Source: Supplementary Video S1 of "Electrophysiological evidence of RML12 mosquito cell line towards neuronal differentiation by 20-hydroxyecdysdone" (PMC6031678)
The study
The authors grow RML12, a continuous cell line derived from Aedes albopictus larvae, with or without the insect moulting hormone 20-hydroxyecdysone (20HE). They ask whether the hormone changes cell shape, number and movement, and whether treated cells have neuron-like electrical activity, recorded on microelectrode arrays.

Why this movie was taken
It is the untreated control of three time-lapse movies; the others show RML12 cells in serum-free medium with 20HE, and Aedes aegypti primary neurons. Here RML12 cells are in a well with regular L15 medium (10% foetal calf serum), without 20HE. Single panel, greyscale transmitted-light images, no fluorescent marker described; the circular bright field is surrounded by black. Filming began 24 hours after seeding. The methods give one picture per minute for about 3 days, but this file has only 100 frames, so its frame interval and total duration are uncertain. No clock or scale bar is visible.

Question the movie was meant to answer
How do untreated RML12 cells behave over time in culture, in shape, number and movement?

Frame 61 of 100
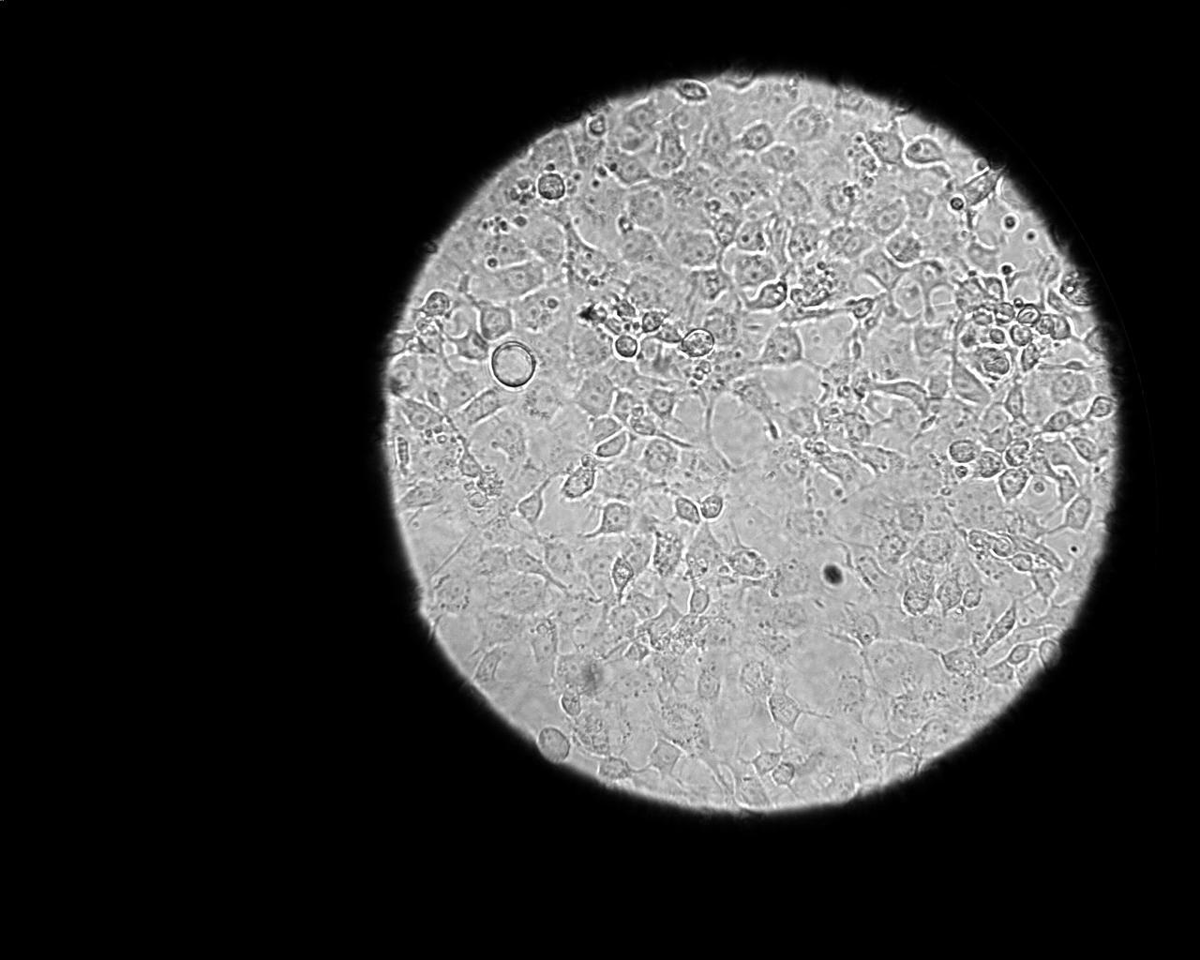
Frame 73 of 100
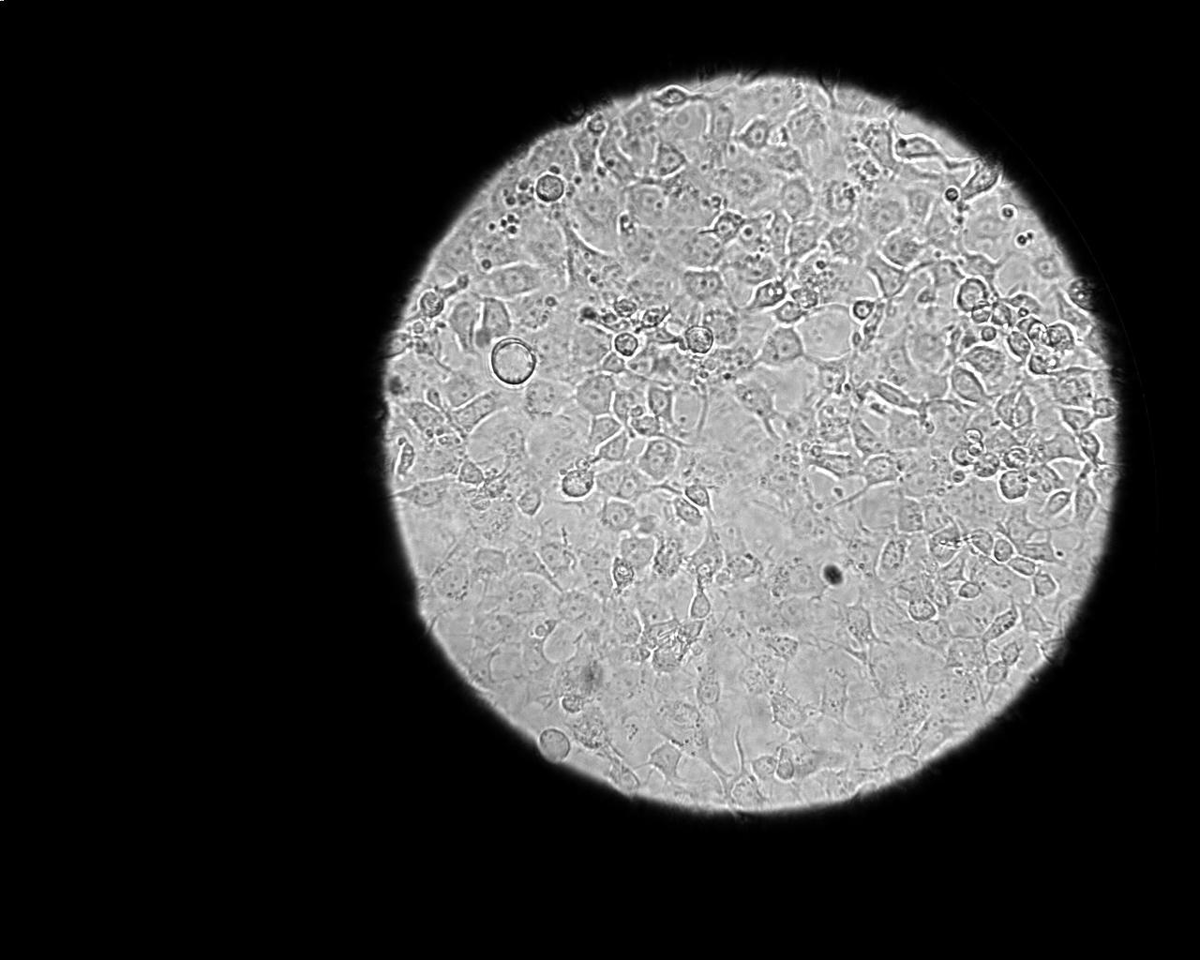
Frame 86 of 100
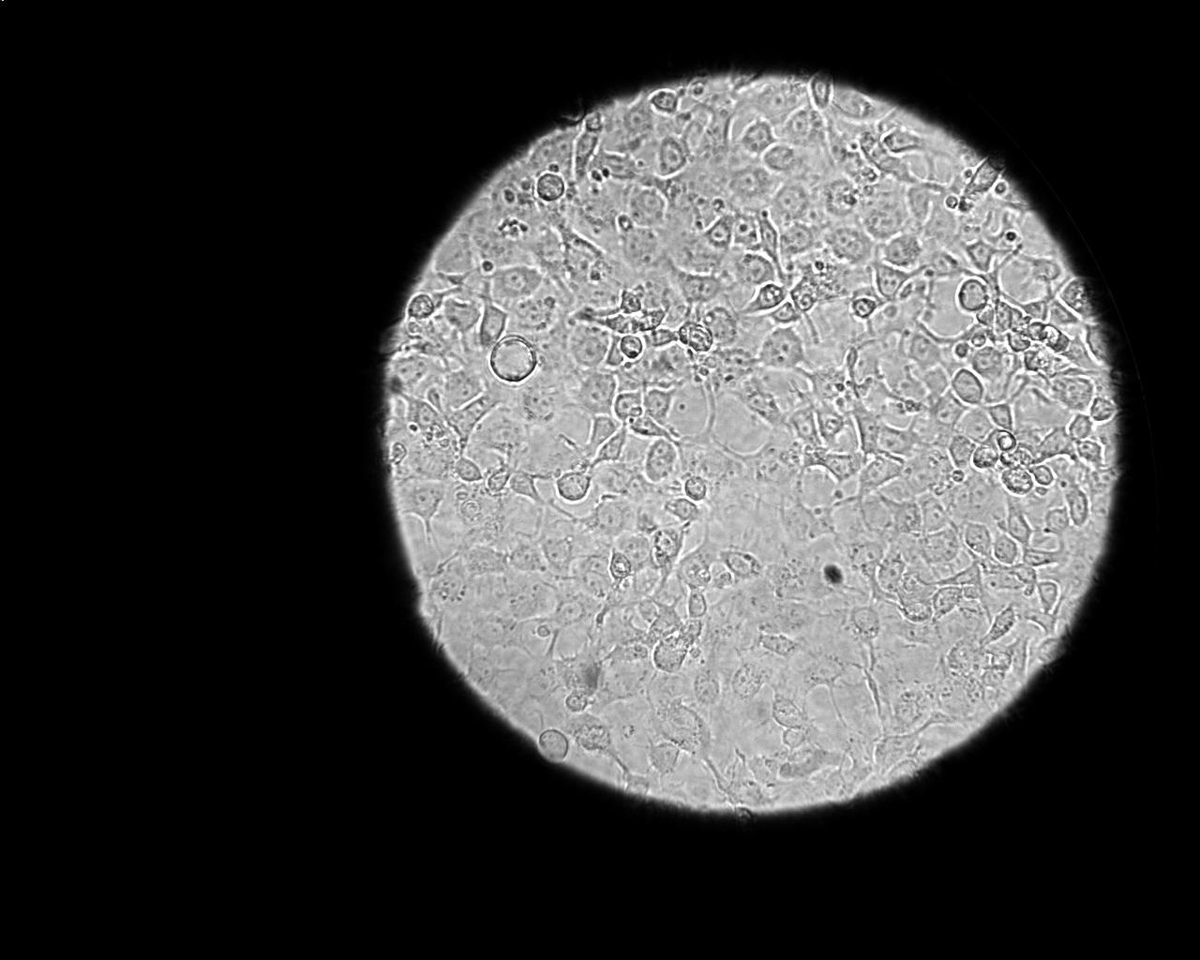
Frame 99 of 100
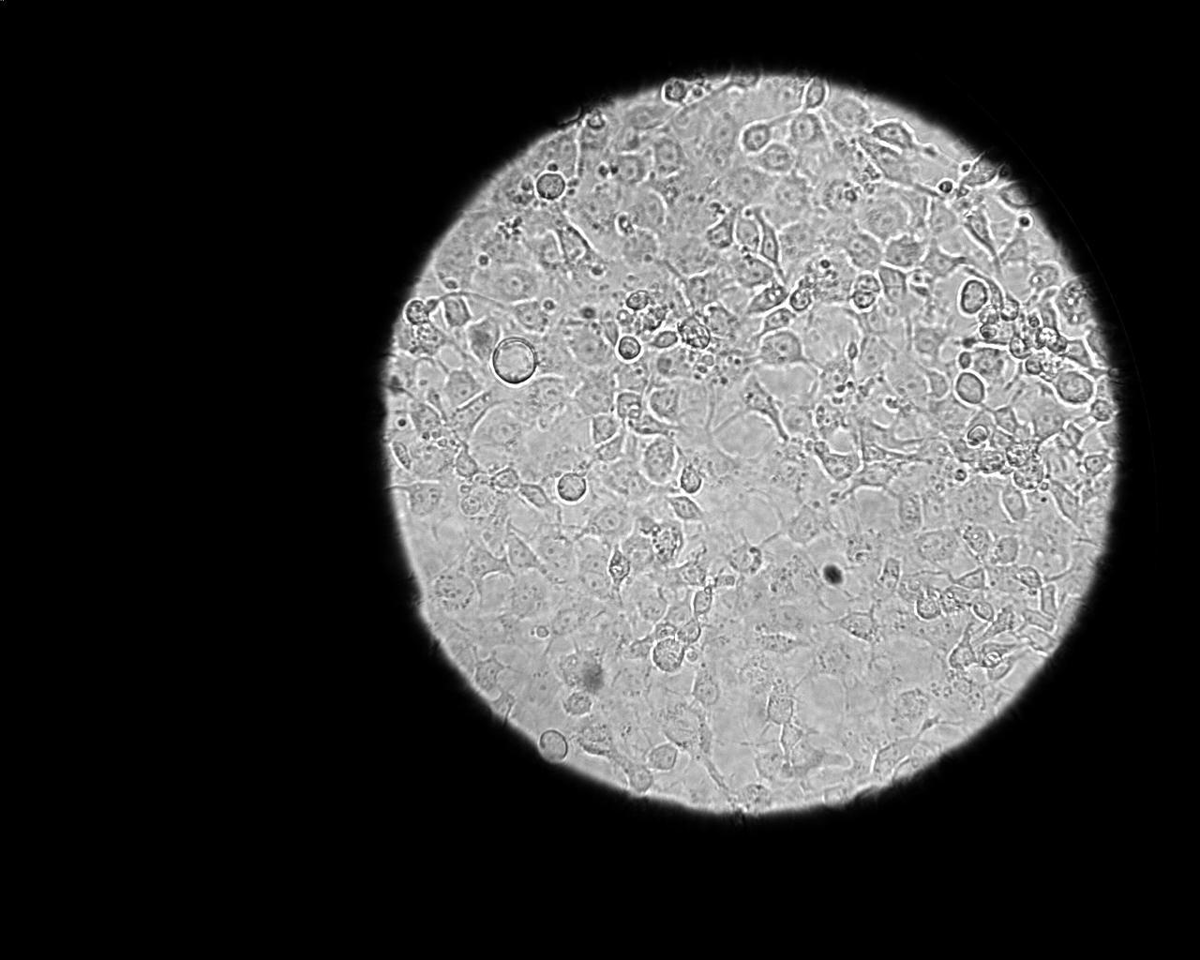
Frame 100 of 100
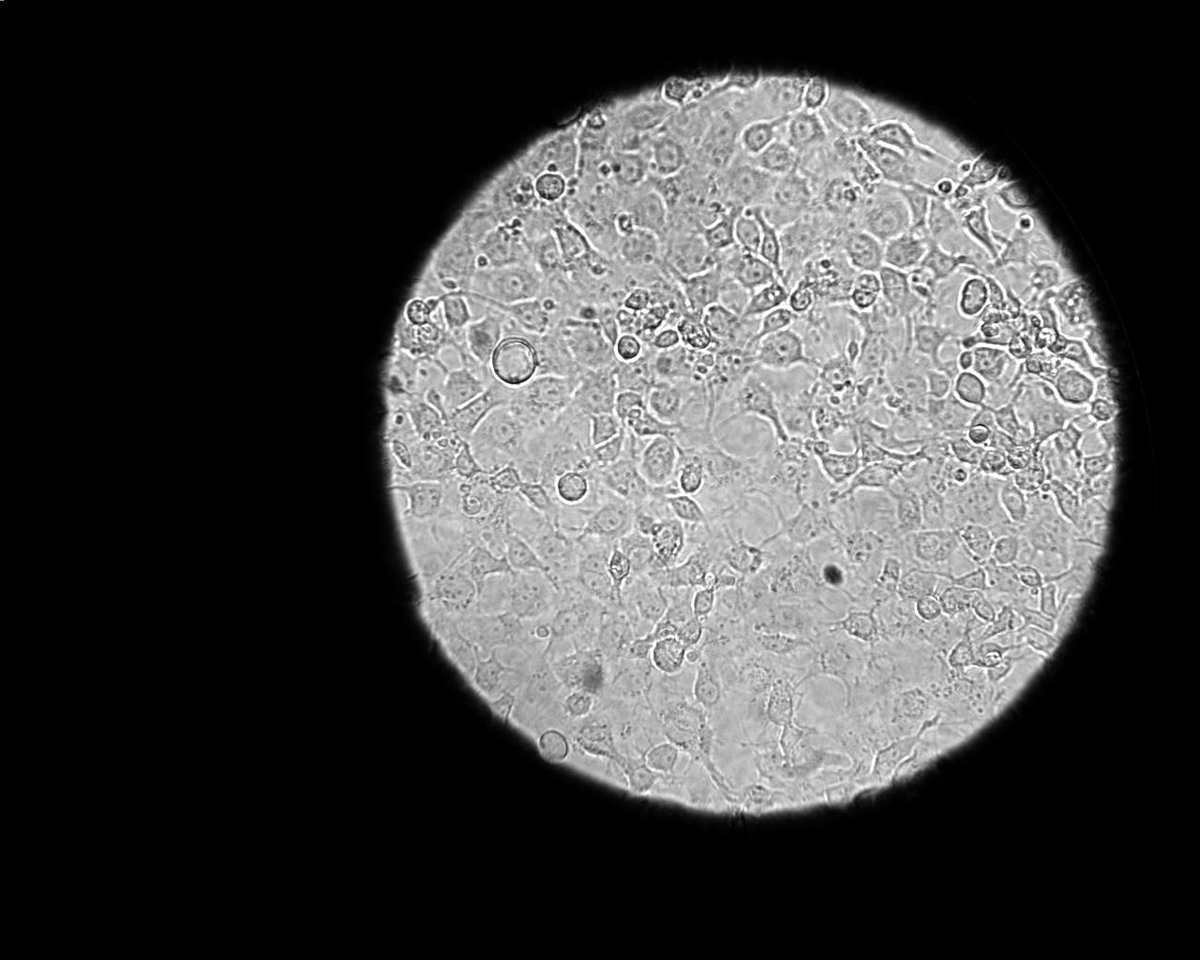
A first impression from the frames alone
Two neighbouring cells take on a smooth, dark-rimmed, empty look like the hollow structure on the left. The upper cell draws into a ball by about frame 73, then develops a sharp continuous rim and a plain interior. The lower oval cell, which the notes do not describe, makes a similar change between about frames 77 and 94, and both persist to frame 100. The round structure on the left lost its internal granules around frames 30-36 and also stayed intact. A repeated, stable conversion suggests a shared process, such as fluid-filled vacuole or vesicle formation or oncotic swelling, rather than one odd droplet. Fluid-filled vesicles have been described in some insect cell cultures, but nothing here identifies these bodies as such.

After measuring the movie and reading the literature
Two "emptying" mosquito cells are probably dividing cells
In an untreated mosquito cell culture, two neighbouring cells draw in and look smooth and dark-rimmed; one then starts to stretch just as a dividing cell does in the same movie, so ordinary cell division is the likelier reading for it, while the fate of the other is open.

First, what limits this result: neither cell divides before the film ends, only one of the two elongates, and there is no DNA or membrane marker. Of six other round bodies followed, two divide and four do not.

The first reader saw two cells beside the right-hand clump become smooth and dark-rimmed, and proposed a shared, stable conversion like that of the hollow structure on the left. The change of look is real in both cells. Steady focus scores and brightness, and unchanged neighbours, argue against a focus change.

The shared conversion is not supported. The left body is more than twice as large, has a doubled rim and was already round at frame 1. The two outlines fall by about 15%, from 829 to 693 and from 807 to 690 square pixels, which speaks against swelling in plan view; height was not measured, and some of the upper cell's fall may be tracing error.

The movie supplies a positive control. A cell at (609,426) is round and smooth-rimmed until about frame 26, then stretches, pinches by frame 33, and its daughters flatten. A second compact cell splits at about frames 56-64. Both stay compact for about 26-30 frames or more, so persistence is no sign of an end state. Rim and interior measures match the control, but they also match a small cell that never divides, so they decide nothing.

Two measurements do help. The upper cell's length-to-width ratio rises from 1.09-1.18 to 1.22, 1.32 and 1.48 in the last three frames. An independent ray method gives 1.21, 1.30 and 1.45, against 1.22, 1.33 and 1.46 in the control as it begins to divide, although that method also gave two false values in earlier frames. Squeezing by the clump is not excluded. In the lower cell, a nucleolus-like spot fades to about 0.44 of its earlier contrast before the rim sharpens; 38 control spots have a median of 0.99, but the lowest is 0.45, so this is suggestive. The lower cell does not elongate.

Rounding before division is near universal in animal cells, and insect S2 cells have a prominent nucleolus in interphase. Division is therefore the likeliest reading, about 85% for the upper cell and 60% for the lower, as an inference. No conversion was seen in the other two movies at the sampling used. The paper uses this video for motility and describes neither cell. A longer stretch of the recording or a DNA dye would settle it.

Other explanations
(a) Fluid-filled vesicle or vacuole shared with the left body. For: similar look. Against: 0.42 of its area, single rim, no growing vacuole seen, upper cell elongates. Upper about 4%, lower about 12%.
(b) Oncotic or other death. For: loss of nuclear detail; the cell (572,486), blebbed and granular earlier, reaches a similar smooth look without dividing. Against: no outline enlargement (height unmeasured), no blebbing in these two, upper cell elongates. Upper about 6%, lower about 13%.
(c) Rounding by crowding or detachment, or mitotic arrest. For: both border a moving clump; edge cell stays round undivided; late stretch of the upper cell could be squeezing, as the clump beside it moves. Against: spot fading in the lower cell; upper AR follows the control's course. Upper about 4%, lower about 14%.
(d) Focus change. Against: steady focus scores, unchanged neighbours. About 1% each.

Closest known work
Nearest: PMC7423972 (opened in passages), review of mitotic rounding, 'a near universal feature of animal cell division'. Same: spread cells round before dividing. Differs: general, not this line. Left as new: only that it is seen in RML12, which is expected.
PMC6003134 (opened in passages): Drosophila S2 mitosis by electron microscopy; prominent nucleolus in interphase, semi-closed mitosis. Same: an insect line. Differs: fixed cells, other species.
PMC6031678 (source, opened): same movie; does not describe these cells.
PMC4148660, PMC4696517 (not opened; abstracts): tension and pressure in rounding.
PMC10657445 (not opened; abstract opening): swelling in regulated necrosis, for the rival only.
Searches on RML12, mosquito cell division and hollow insect-cell vesicles gave no description of such a conversion.

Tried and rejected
Rim and interior match to the dividing cell: dropped as evidence, because the undivided cell (572,486) matches too. Shrinkage as proof of division: dropped for the same reason; it only speaks against outline swelling. Halo thresholding for AR: unstable. Ray widths at frames 92 and 94: false values. Phase correlation for drift: locked on dust, missed the frame 36-37 jump. Spot tracking after frame 70: jumped to the rim; central readings after that vary from 20 to 3. The first 115-spot population: 0 lost, but re-locking is possible over 48 frames, so replaced by the 19-frame test of 38 spots. Contour trace of the control is wrong at frame 1 and near frame 33. Focus change as cause: rejected.

